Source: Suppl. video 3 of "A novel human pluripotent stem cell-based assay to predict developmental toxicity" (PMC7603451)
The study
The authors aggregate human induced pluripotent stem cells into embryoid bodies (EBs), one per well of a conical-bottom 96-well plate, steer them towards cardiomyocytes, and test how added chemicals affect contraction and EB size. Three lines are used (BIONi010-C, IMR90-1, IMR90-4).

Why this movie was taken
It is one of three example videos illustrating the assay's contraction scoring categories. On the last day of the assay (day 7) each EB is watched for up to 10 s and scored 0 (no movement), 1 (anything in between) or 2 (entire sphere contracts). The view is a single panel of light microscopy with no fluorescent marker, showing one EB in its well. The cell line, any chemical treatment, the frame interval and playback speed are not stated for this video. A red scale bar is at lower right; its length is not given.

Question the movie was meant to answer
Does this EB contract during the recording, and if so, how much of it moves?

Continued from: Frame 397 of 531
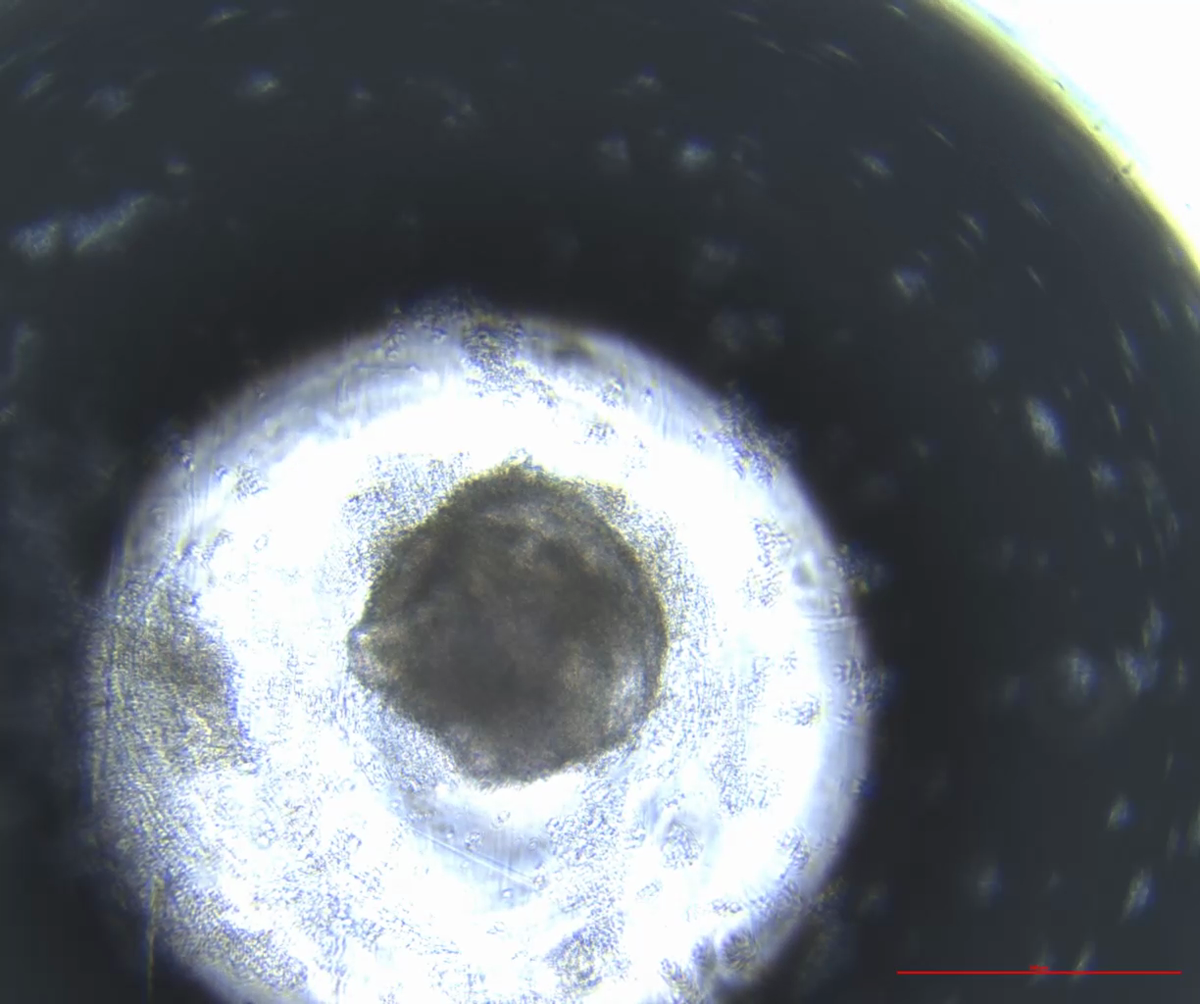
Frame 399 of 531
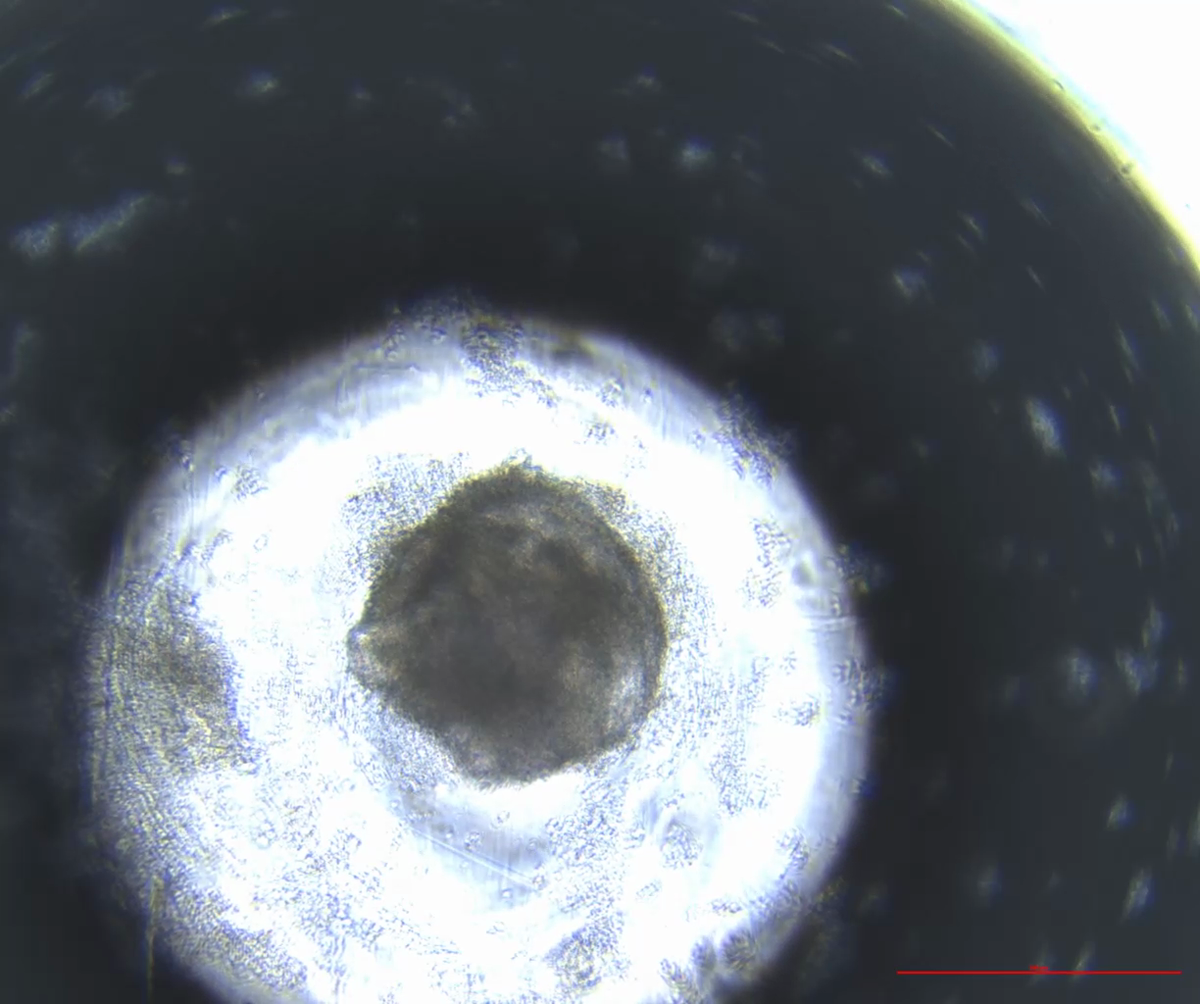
The embryoid body as a whole shifts by a tiny step here, but it does not contract. The sphere, the shed cells and the well wall all move together in a single frame and do not spring back, so the plate or view has been displaced and the tissue merely carried with it.

A beat in this embryoid body would be strongest at the bulge and would relax within about 20 frames. The bulge itself keeps its resting shape. The patch therefore remains in its pause, about 55 frames after the last onset.

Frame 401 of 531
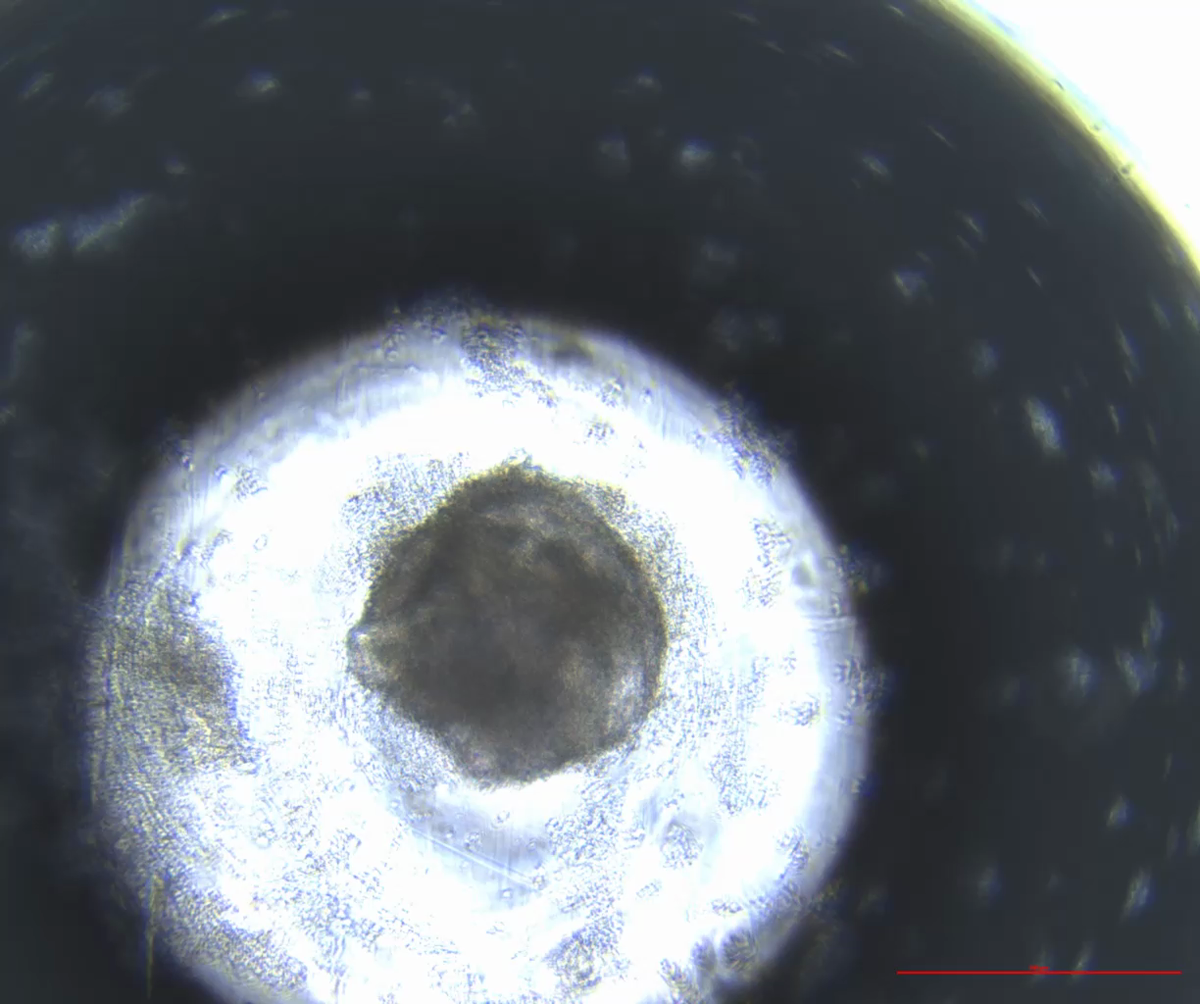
The bulge stays at rest, holding its relaxed shape in the slightly shifted position it took with the rest of the view. No region of the embryoid body shortens or recoils.

The absence of any return is informative: an elastic tissue released from contraction would already be springing back. The small displacement is therefore of the whole well, and the pause between beats continues. The timings in seconds still rest on an assumed 10 s clip; at 25 frames per second, every duration would be about twice as long and the rate about 15 beats per minute.

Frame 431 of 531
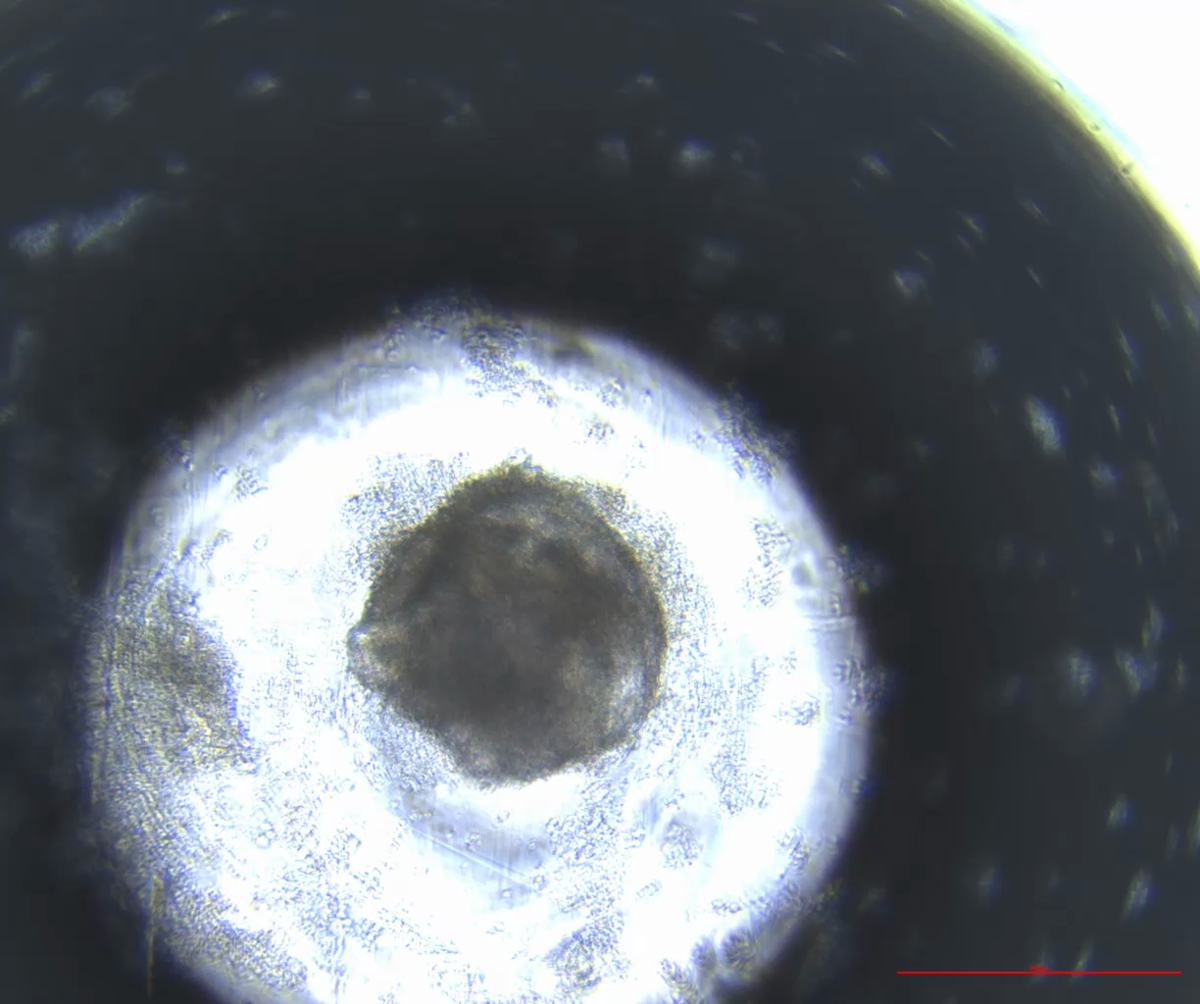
The contractile patch rests throughout this interval. The bulge, the tissue beneath it and the shed cells on the adjoining shoulder show no upstroke, only very small drifts shared with the well after the earlier displacement.

By its end about 87 frames have passed since the last onset, still short of the 95 to 102 frames that separated earlier beats. The silence is therefore the late part of a normal pause and not a lost beat. No region outside the patch fires during it, which would have been the easiest time to see an independent second focus. Partial beating remains the reading.

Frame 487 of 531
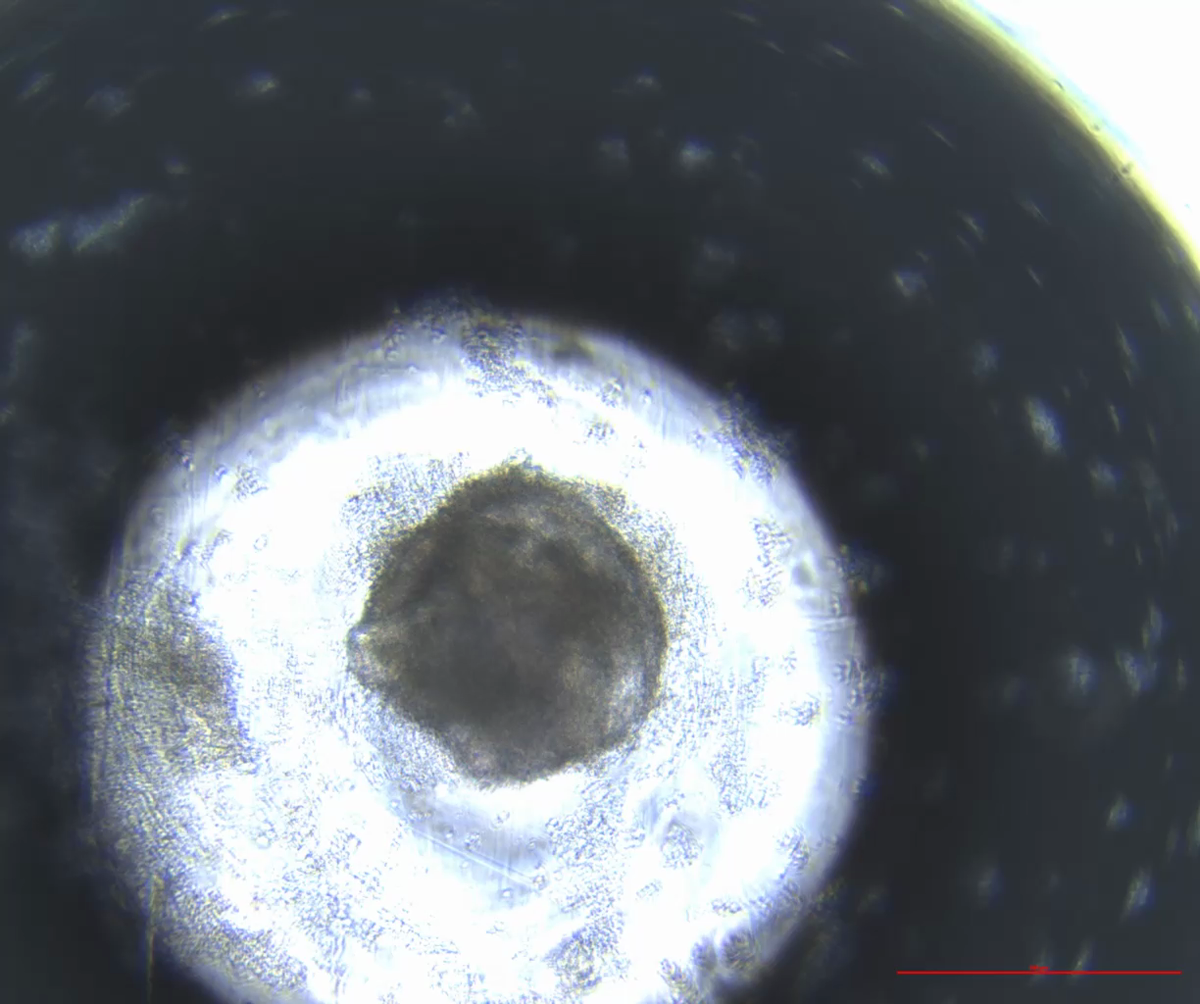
The bulge beats a fifth time, starting near frame 442, about 98 frames after the fourth onset, so the rhythm survived the jolt unchanged. It is fully shortened by about frame 447, half relaxed by frame 454 and mostly back by frame 459. As before, the tissue at the bulge slides along the margin, the shed cells on the neighbouring shoulder are pushed along and return, and the far side is barely disturbed.

Five beats have now come 95 to 102 frames apart, with nearly the same size and spread. Steady timing suggests a single stable pacemaker; a constant boundary suggests a fixed structural limit, such as non-cardiac tissue or weak gap-junction coupling, more than conduction that fails now and then. Nothing in the unlabelled tissue decides between these. The extent fits score 1: the patch contracts reliably, and the whole sphere does not.

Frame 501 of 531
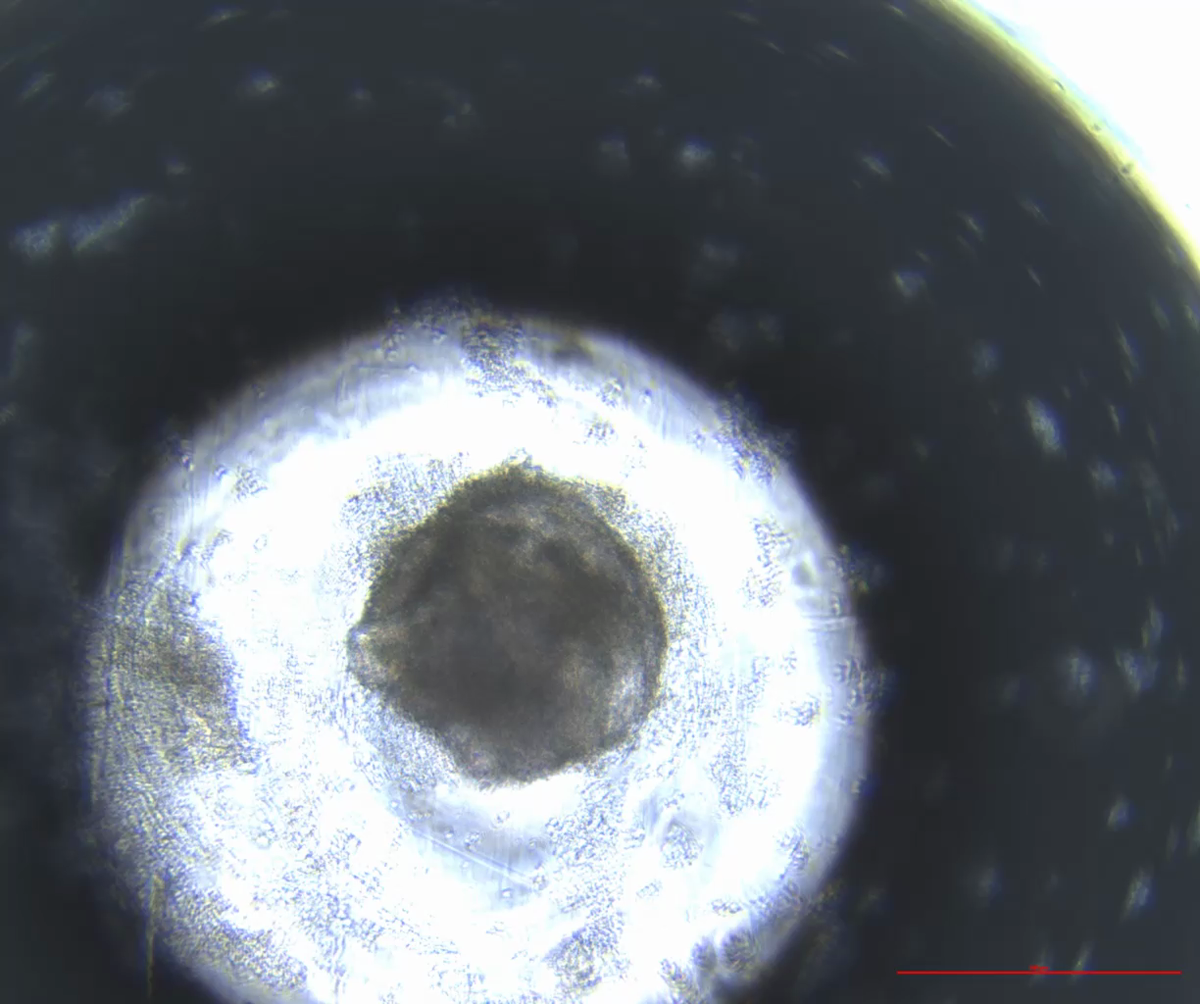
The contractile patch is back at rest: the bulge, its neighbouring margin and the shed cells hold their places, and no other region shortens. About 59 frames have passed since the last onset, well inside the usual pause.

The quiet interval fits the established rhythm and again shows full relaxation between beats, with no extra or early twitches. The reading stays score 1.

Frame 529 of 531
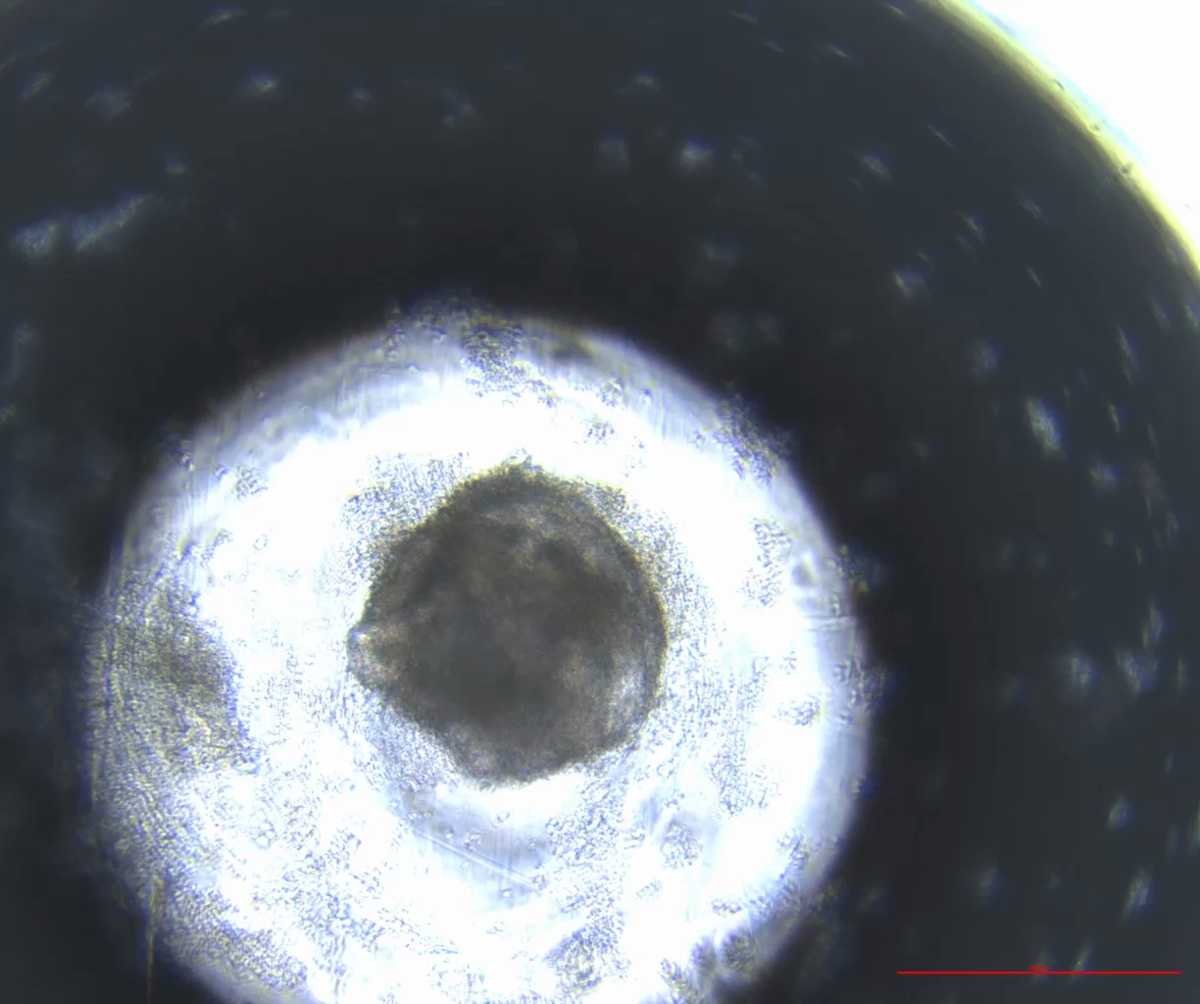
The embryoid body ends the recording in a pause: the bulge stays relaxed through this interval, 87 frames after its last onset, so a further beat was not yet due. The earlier gaps of 95 to 102 frames would put it just beyond the end of the clip.

The answer to the assay question is score 1. The bulge and adjoining tissue, roughly a quarter of what is visible, contracted five times in a regular rhythm, while the rest of the sphere was at most faintly rocked. Differentiation therefore probably yielded a working, coupled group of cardiomyocytes, but not a sphere that contracts as one. Calcium imaging and troponin staining would show whether the still part lacks cardiomyocytes or holds ones that are silent or poorly coupled. With treatment unstated, the partial response cannot be blamed on a toxicant.

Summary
This embryoid body is a cohesive ball of cells derived from human induced pluripotent stem cells and steered towards cardiomyocytes. In such tissue, pacemaker activity triggers calcium entry, sarcomeres shorten, and gap junctions spread the beat, so visible movement reports both cardiac differentiation and coupling. Here only part of it beats. The side bulge and the tissue beneath it twitch five times, starting near frames 47, 149, 249, 344 and 442.

Each twitch reaches its peak within about five frames, then relaxes over roughly 12 to 20. The patch slides along the margin by about 0.5 to 1% of the body's diameter, pushes the shed cells on the neighbouring shoulder along, and returns fully. The beats come 95 to 102 frames apart: about 32 per minute if the clip lasts 10 s, about 15 if it runs at 25 frames per second. Between beats the tissue is still. Small shifts between about frames 384 and 399 involve the whole well and are not contraction.

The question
The movie answers it: the embryoid body contracts, but only in part, which is score 1. Score 0 is excluded because the same region shortens and recoils five times in a regular rhythm, with the well wall still during the first three beats and no comparable local change in the pauses. Score 2 is excluded because clear movement covers only about a quarter of the visible tissue, and the far side is at most faintly rocked, probably passively. A companion recording of a still embryoid body shows no such local events. Confidence is high for partial contraction, and lower for the exact boundary of the patch, since the core is dark and has little texture to follow. The rate in real time is not known.

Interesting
First, the beat is regular and its extent constant. A single dominant pacemaker in a small, well-coupled group of cardiomyocytes would explain this; I am fairly confident of the rhythm and less so of the cause. Reported rates for comparable cardiomyocytes span about 12 to over 60 per minute [PMC3984432], so neither time base is implausible. Calcium imaging would locate the pacemaker.

Second, the contraction stops at about the same boundary every time. The remaining tissue may contain few cardiomyocytes, or cardiomyocytes that are poorly coupled or too weak to move it. Troponin and connexin 43 staining, calcium-wave mapping and electrical pacing of the still side would separate these.

Third, a partly beating body would be unusual for an untreated control: a later paper on this assay required more than 90% of vehicle controls to beat fully on day 7 [PMC10944425]. Treatment could therefore be involved, but it is unstated and a minority of controls may also beat partly. The abundant granular material, probably shed cells, is equally ambiguous; viability and caspase staining against untreated bodies would help.

